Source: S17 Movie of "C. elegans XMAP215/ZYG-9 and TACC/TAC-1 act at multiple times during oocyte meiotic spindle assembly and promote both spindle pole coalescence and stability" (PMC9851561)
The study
The authors film oocytes inside whole, immobilised C. elegans worms. Oocyte spindles form without centrosomes. Fast-acting temperature-sensitive mutations in zyg-9 (XMAP215 family) or tac-1 (TACC family), both microtubule regulators, let them switch protein function off (26°C) or back on (15°C) at chosen times in meiosis.

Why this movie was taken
It is a downshift experiment. A zyg-9(or1984ts) oocyte is kept at 26°C, then moved to 15°C during the multipolar stage, before a bipolar spindle is established; control oocytes were treated the same way. GFP::ASPM-1 (cyan) marks spindle poles and pole foci; mCherry::H2B (magenta) marks chromosomes. The green sphere, top right, is an added marker for the downshift. Single panel, a 3D Imaris view of spinning disk confocal stacks (1 µm z-spacing, 20 µm deep), one stack every 10 s, played at 5 frames per second. The film covers nuclear envelope breakdown to the onset of spindle shortening in meiosis I. No clock is printed. Scale bar 1 µm.

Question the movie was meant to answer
How do the number, size, brightness and arrangement of the ASPM-1 foci compare before and after the downshift, and how are the chromosomes arranged?

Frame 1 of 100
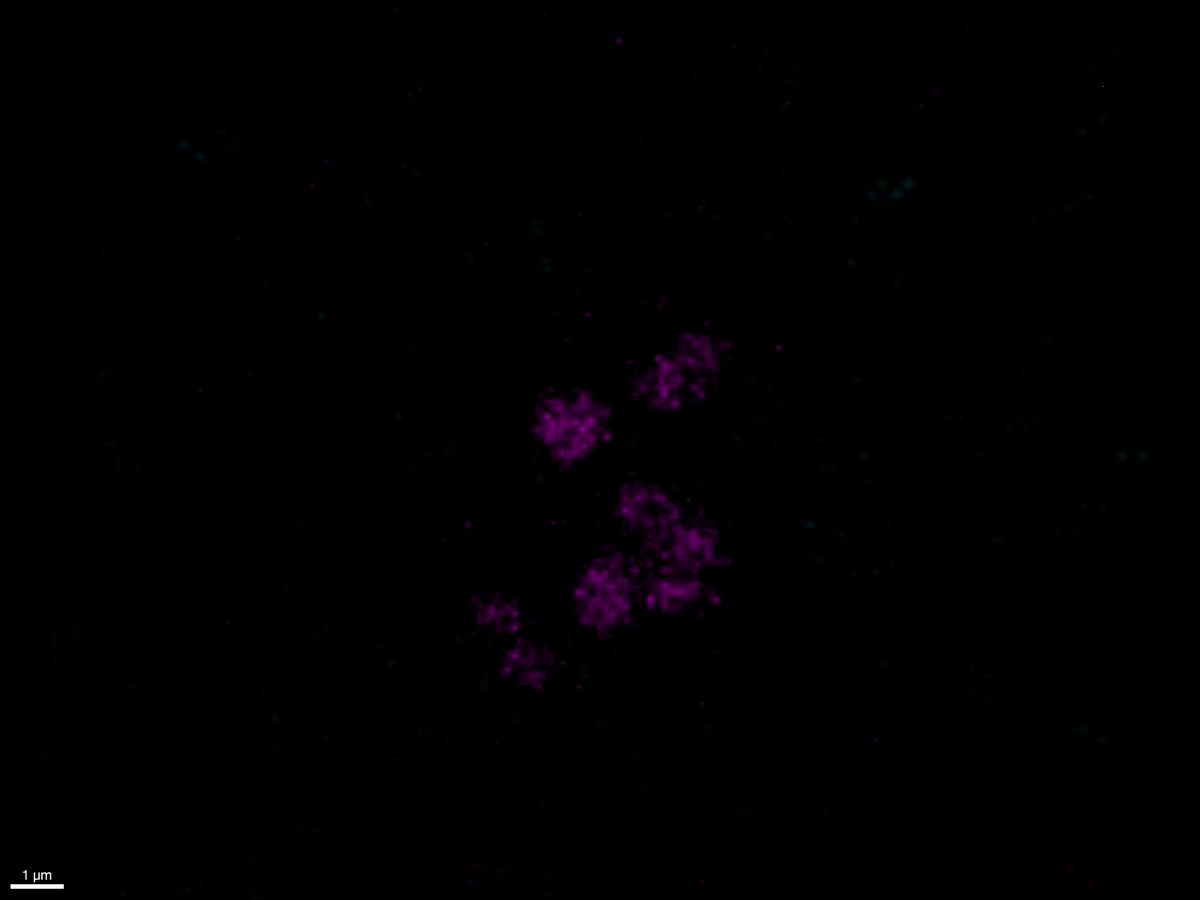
The oocyte is at or close to nuclear envelope breakdown and has not begun to gather visible spindle poles. C. elegans oocytes enter meiosis I with six bivalents, each a pair of homologs joined by a crossover. Here, mCherry::H2B shows roughly six condensed bodies, some two-lobed, spread over about 7 µm with no shared axis or plate. GFP::ASPM-1 gives only faint scattered specks, no more concentrated around the chromosomes than elsewhere. The envelope itself is unlabelled, so its state is inferred from the film's stated starting point.

Without centrosomes, such oocytes are known to form a peripheral cage of microtubule bundles around the chromosomes after breakdown. ASPM-1 first lines these bundles, then becomes restricted to many small foci that coalesce through a multipolar stage into two poles (PMC7328010). ZYG-9, an XMAP215-family protein, works with TAC-1. XMAP215 proteins generally promote microtubule growth, yet in these oocytes ZYG-9 knockdown raises spindle microtubule levels, lets bundles pass among the chromosomes, and makes pole foci fuse and break apart again (PMC7328010).

No downshift marker is present, so the mutant ZYG-9 should still be inactive at 26°C. The experiment asks whether restoring ZYG-9 at the multipolar stage lets an already disordered set of foci become bipolar, or whether its earlier absence leaves lasting defects.

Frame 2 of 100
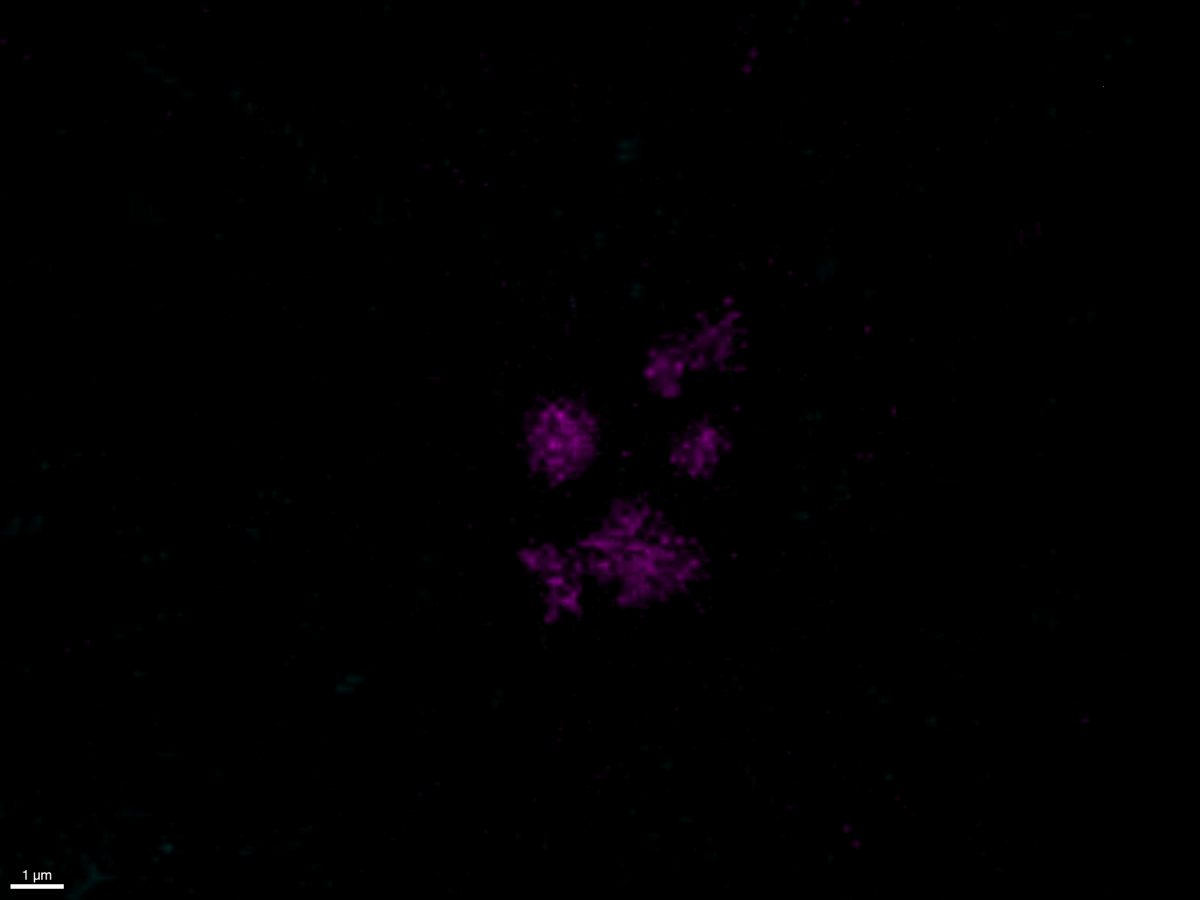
The bivalents have shifted relative to one another within about 10 s, but no spindle is visible yet. The two-lobed bivalent at one edge now lies against the large central group, and a single compact body stands apart on that group's other side. The whole set spans slightly less, nearer 6 to 7 µm than 7 to 8 µm along its longest dimension. Because the spacings changed, this is not just the whole oocyte drifting, although a tilt or stack-to-stack motion could alter how bodies overlap in projection.

Bivalents probably become freer to move as the envelope gives way, and early microtubules may push them inward, but neither envelope nor microtubules are labelled. One interval cannot establish a lasting inward trend.

GFP::ASPM-1 remains as sparse, faint specks with no enrichment around the chromosomes, so no pole foci can be counted yet. The downshift marker is still absent, so ZYG-9 should remain inactive.

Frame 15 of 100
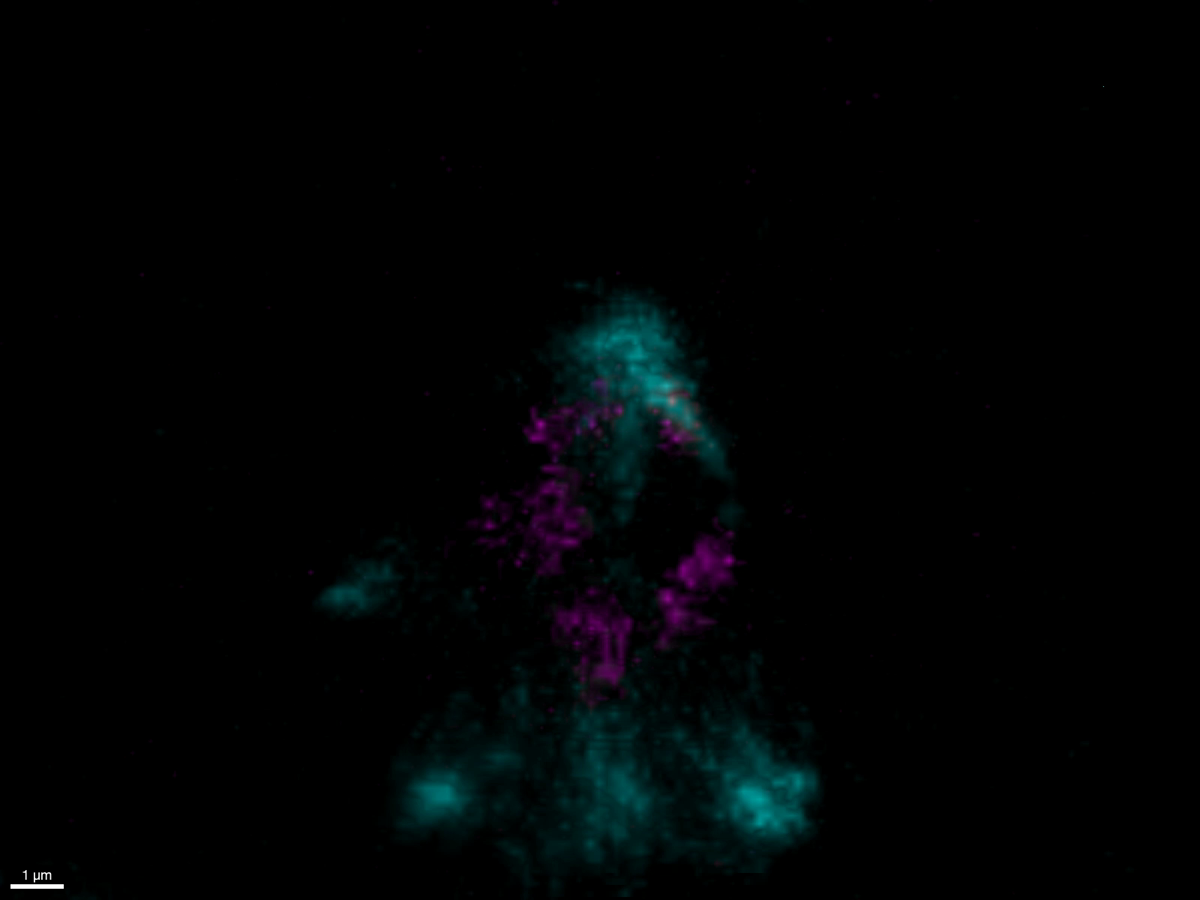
The mutant oocyte has begun assembling its acentrosomal spindle and looks multipolar. Within roughly 40 to 70 s, GFP::ASPM-1 went from sparse specks to a partial cage around the bivalents, densest as a cap at one end. A broad band then crossed the chromosome region before the signal concentrated at separate sites. ASPM-1 now forms the cap, a small focus off to one side, and two brighter foci about 6 µm apart at the far end, linked by diffuse signal. These are probably gathered microtubule minus ends, though microtubules are unlabelled.

In control oocytes, early microtubules are known to form a cage at the periphery. The crossing band may mean that without ZYG-9 some bundles run among the chromosomes, but in projection it could lie in front of or behind them.

The bivalents drew together briefly, then spread again to about 6 µm without a plate, so the earlier inward shift did not last. No downshift marker is present, so ZYG-9 should still be inactive.

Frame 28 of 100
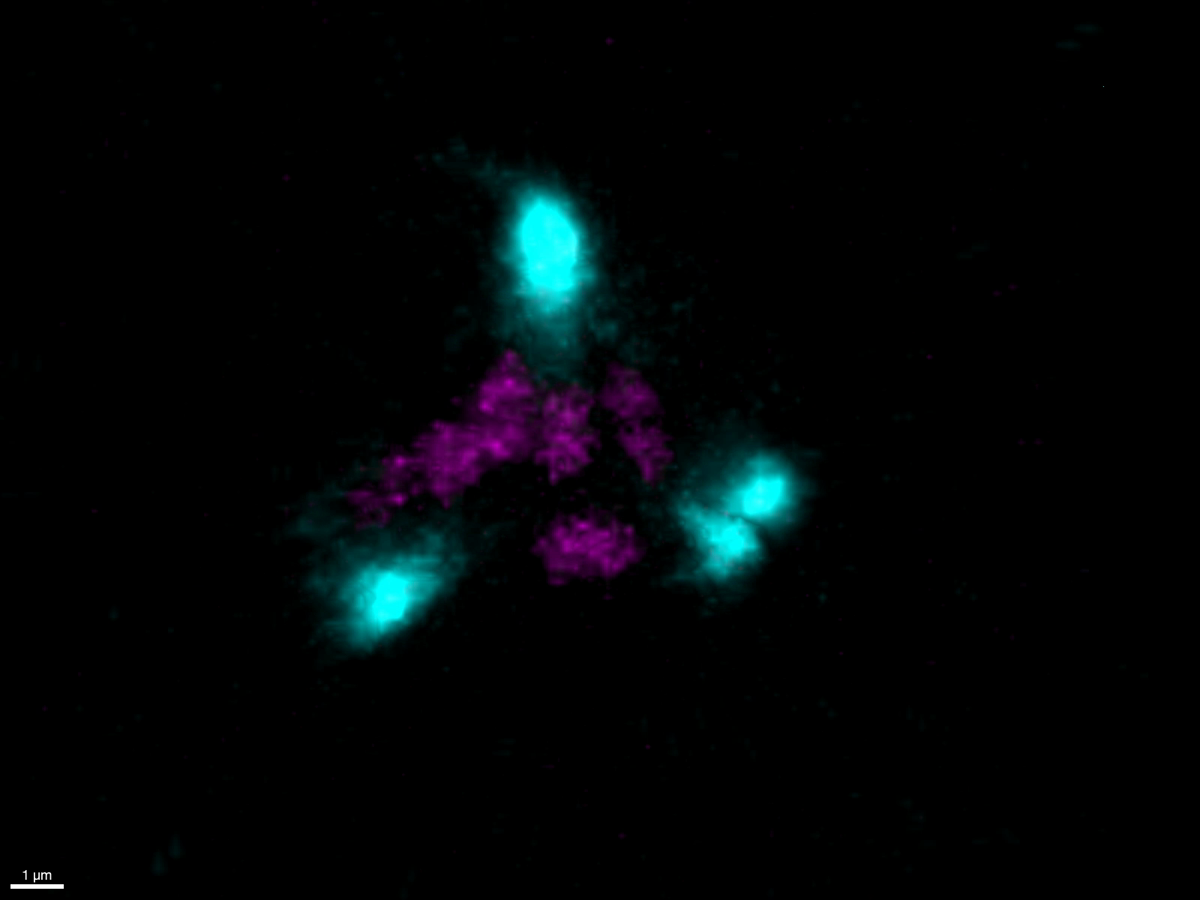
The mutant oocyte is compacting its ASPM-1 into dense, bright foci, but these foci do not coalesce into two poles: it still holds four foci at three sites, which confirms the multipolar state. The broad cap narrowed into one bright focus, most sharply within a roughly 20 s stretch as its shell-like arc faded. ASPM-1 now marks this pole, a single focus opposite, and a close pair about 1 µm apart, at the corners of a triangle with sides of roughly 6 to 7.5 µm.

The pair has been unstable. Its two foci came together within about 10 to 20 s, moved almost 3 µm apart, touched, separated and touched again, all within the last 80 s or so, without lasting fusion. Tilt could change the apparent spacing, but repeated joining and splitting is the pole instability reported after ZYG-9 knockdown, whereas control foci usually stay merged once they touch (PMC7328010).

Dynein probably helps gather minus ends into these foci. The downshift marker is still absent, so focusing itself proceeds with ZYG-9 compromised; stable coalescence to two poles has not.

The bivalents clustered centrally, then spread again over about 6 µm among the poles. With three competing poles there is no single axis, which probably explains the missing plate.

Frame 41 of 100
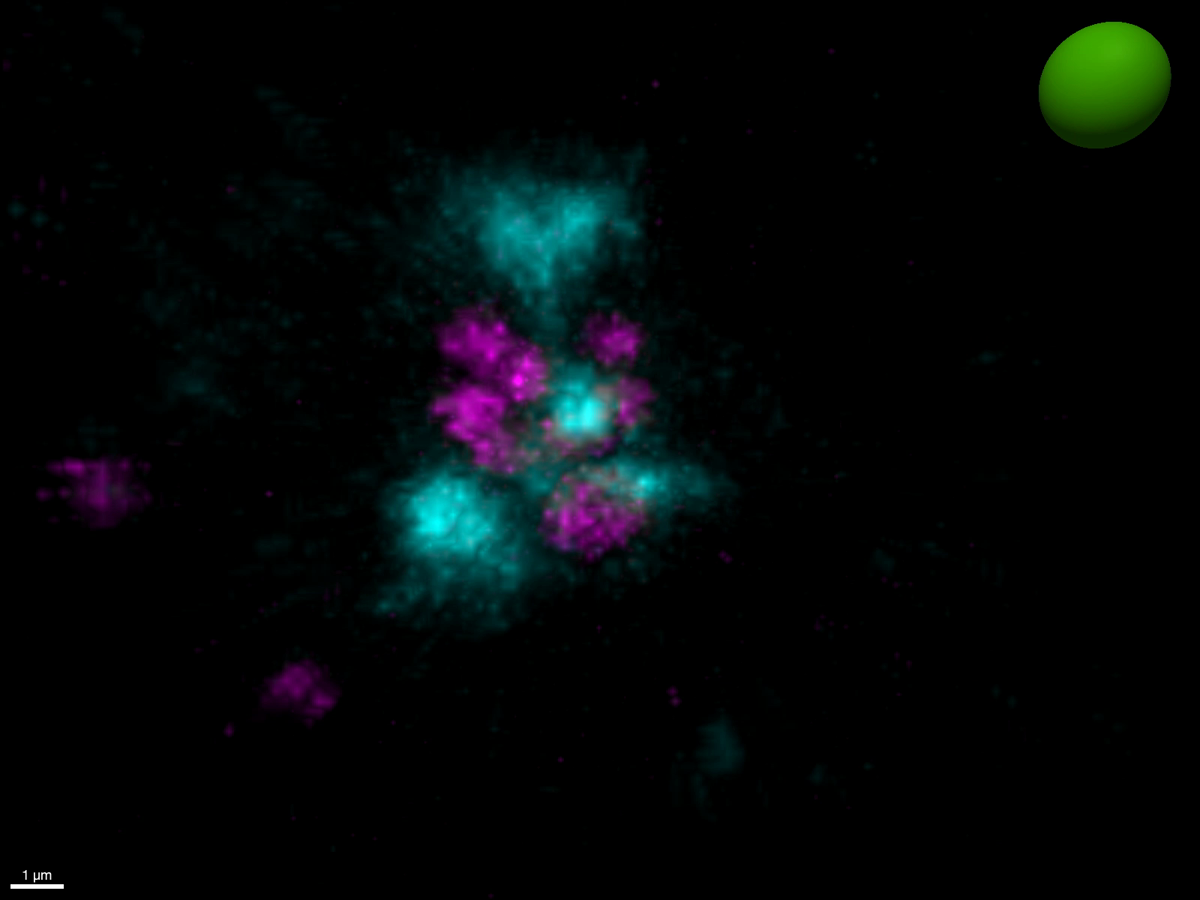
ZYG-9 function should now be returning, since the downshift marker appeared 10 s after the previous note, but the oocyte is still multipolar about 120 s after that. The close pair of foci drew apart to about 2 µm within 20 s instead of fusing. One ASPM-1 focus now lies among the bivalents and a fainter one beside the most isolated bivalent, about 1.6 µm away. These are probably the former pair: the spindle was nearly lost from view for a single stack, but its layout just before and just after matches. A new tilt could still place a focus over chromosomes in projection.

The two strongest poles, still about 6 µm apart, loosened progressively once back in view: the brightest fell from saturation to a dim fan roughly twice as wide, the other became a broad patch. ASPM-1 covers a larger area than at the downshift, so minus ends are probably splaying rather than only losing the marker. Changed microtubule dynamics as ZYG-9 returns, cooling itself or altered focus could each contribute.

The bivalents have drawn into a group about 5 µm across without a plate. The distant H2B bodies are probably other cells' nuclei, not lost bivalents.

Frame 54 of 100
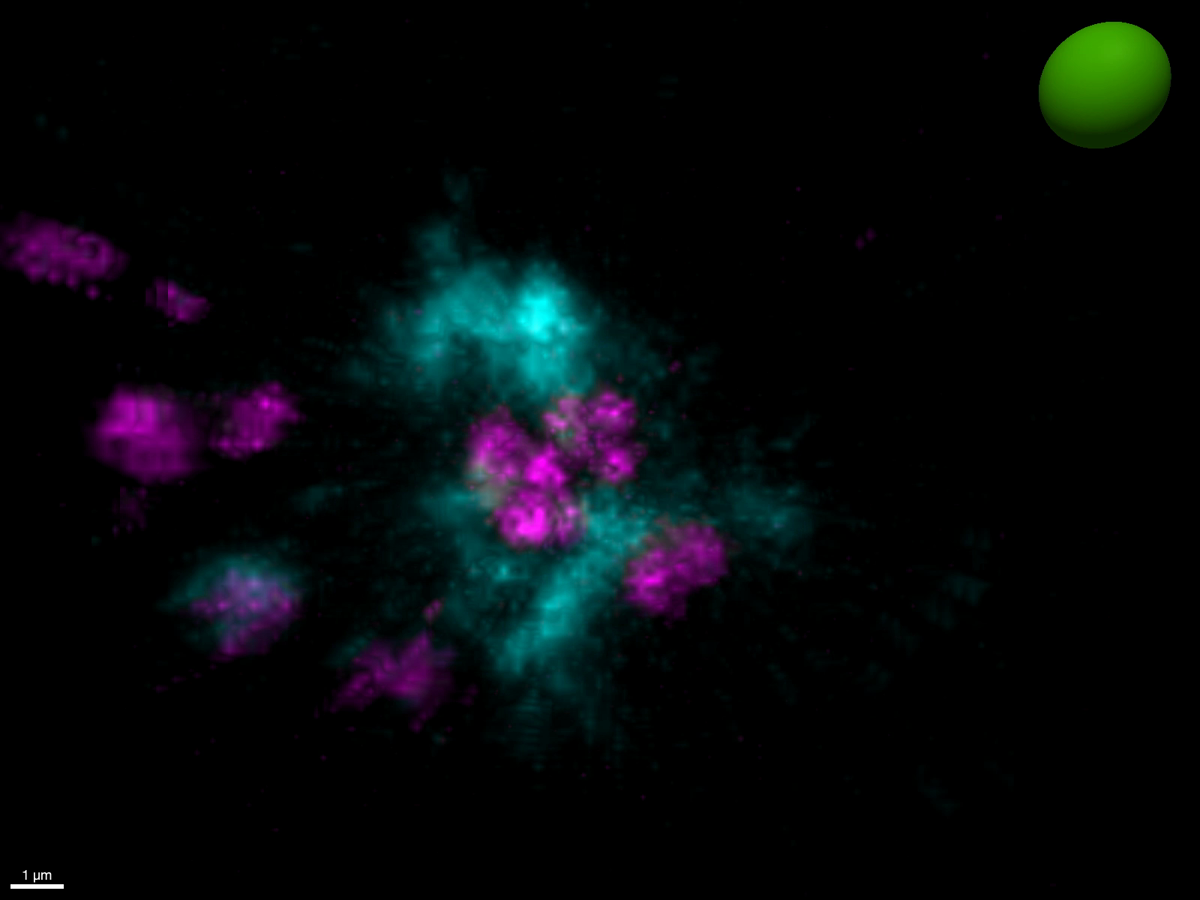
With ZYG-9 presumably active again, the oocyte is moving from compact competing foci toward two opposed but poorly focused pole regions. Over the first 40 to 60 s, the ASPM-1 focus among the bivalents stretched toward the fan-shaped pole and seemed to merge with it, while the focus beside the isolated bivalent lengthened, then dimmed to a faint patch. Motors probably drew in the stray minus ends, though tilt could mimic a merger in projection.

The opposite pole stayed bright at first, then loosened into an oblique bar with diffuse signal reaching toward the isolated bivalent. The fan became a broad cap with a brighter spot, so neither pole has sharpened. Roughly 5 µm now separates them.

Most bivalents have packed into a cluster about 3 µm across between these regions, but one remains outside it and there is no clear plate. Bipolarity is therefore emerging, not established. The distant H2B bodies shift relative to the spindle, supporting their being outside it.

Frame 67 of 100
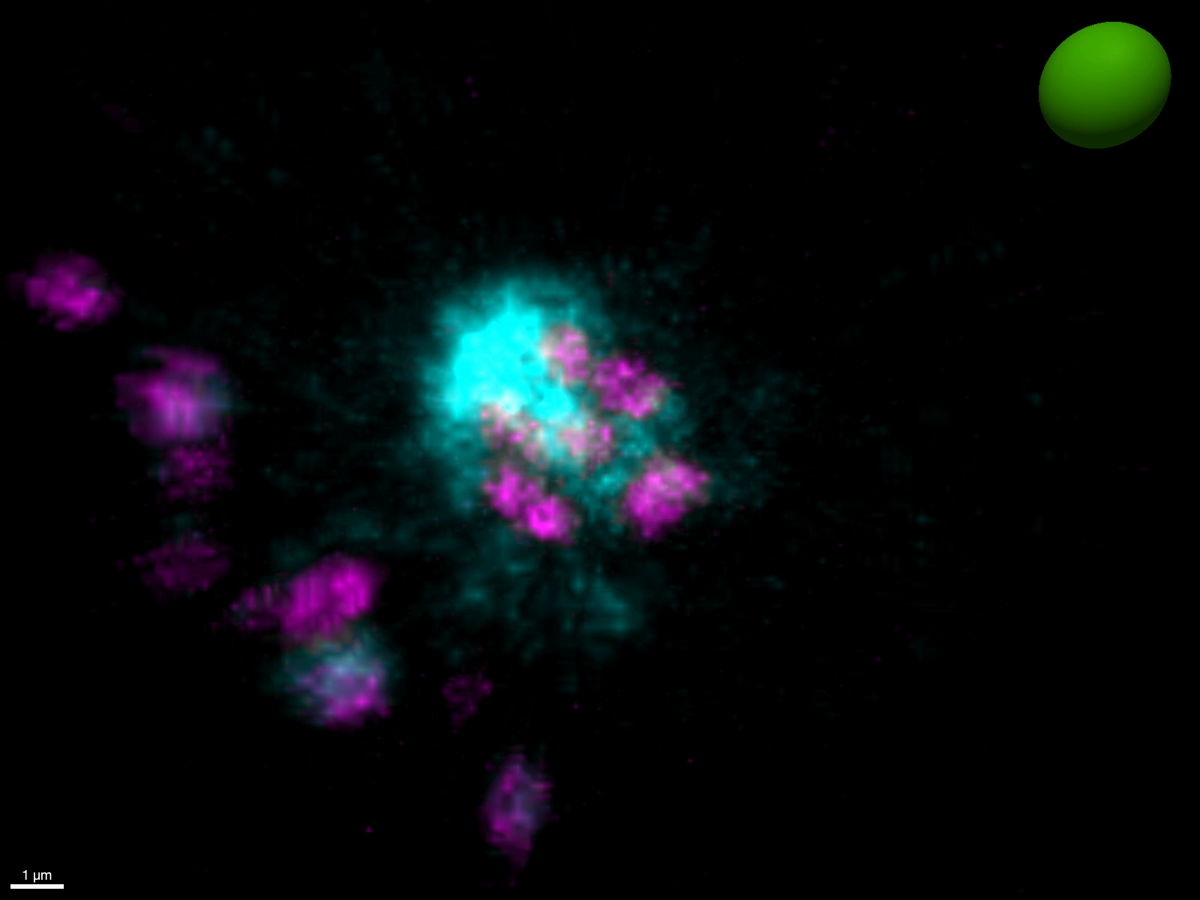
The oocyte has concentrated its visible ASPM-1 into one dominant mass, so the two-ended layout of the last note did not persist in this view. The broad cap first tightened toward its bright spot, loosened, then brightened strongly over about the last 40 s into a mass about 3 µm across. Meanwhile the opposing oblique bar faded within roughly 70 s to diffuse haze.

The mutant spindle may be collapsing toward one pole as motors pull minus ends together. Alternatively, the spindle may be turning its axis toward the viewer, stacking both poles in projection. The bivalents favour some rotation: the packed cluster opened into about six separate bodies, loosely ringed, as an end-on view would produce. Several now overlap the ASPM-1 mass.

The outlying bivalent has come closer, shrinking the whole set modestly, from about 5.4 to 4.8 µm, though tilt could foreshorten it. No plate is evident, so restored ZYG-9 has not yet visibly produced a stable bipolar spindle.

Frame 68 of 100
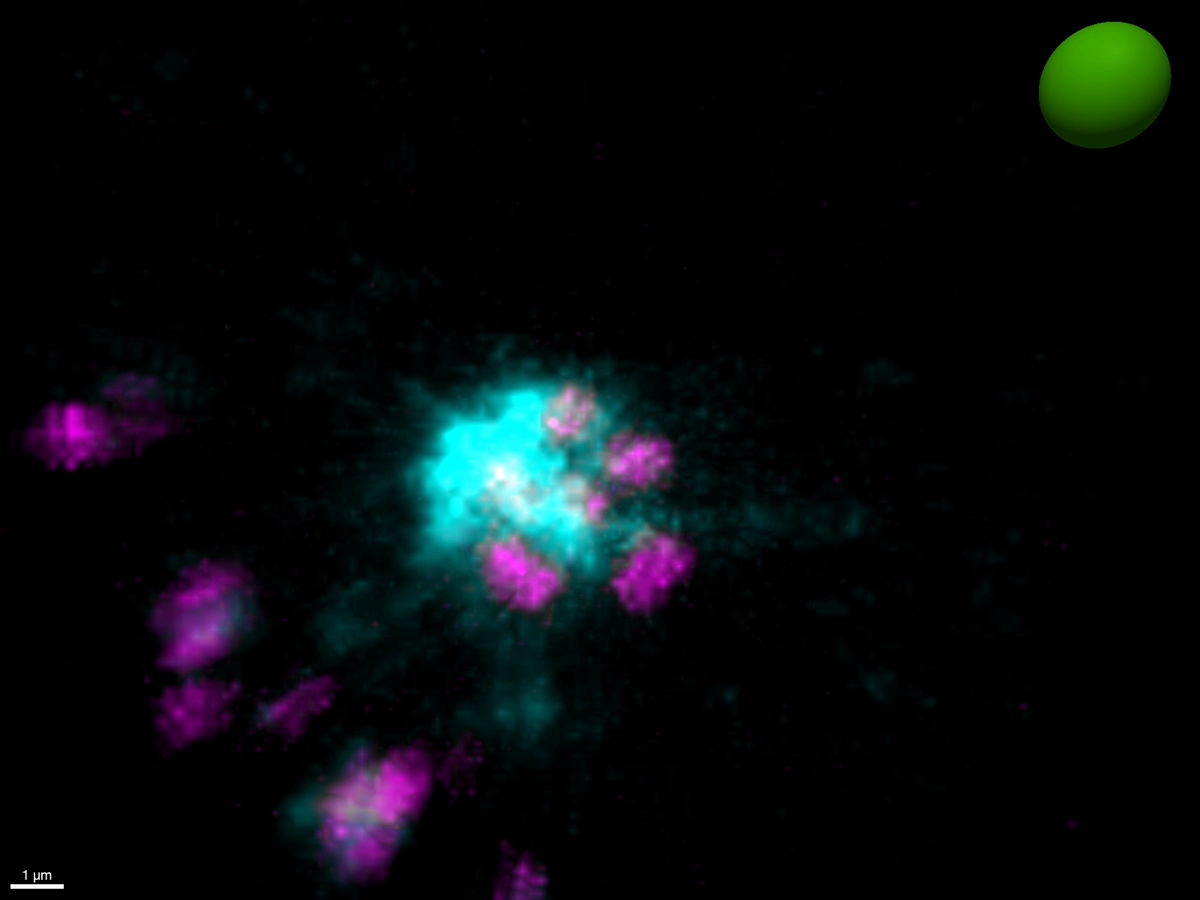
The oocyte keeps a single dominant ASPM-1 mass, with no second compact pole, so bipolarity is still not evident about 10 s later. The mass is a little broader, about 3 to 3.5 µm, and lies nearer the centre of the bivalents. A bivalent that sat at its margin is now enclosed by it in this view. The other bivalents keep their loose ring, about 4 µm across, without a plate.

The whole spindle moved 1 to 2 µm within the oocyte's surroundings, and the distant H2B bodies moved the same way by unequal amounts. Tissue movement or a tilt therefore probably explains most of the change, including the greater overlap of ASPM-1 with chromosomes. The two-lobed bivalent at the ring's edge now looks like one compact body, which also fits a tilt. Minus ends could instead be spreading among the bivalents as the poles collapse, but one interval cannot separate these.

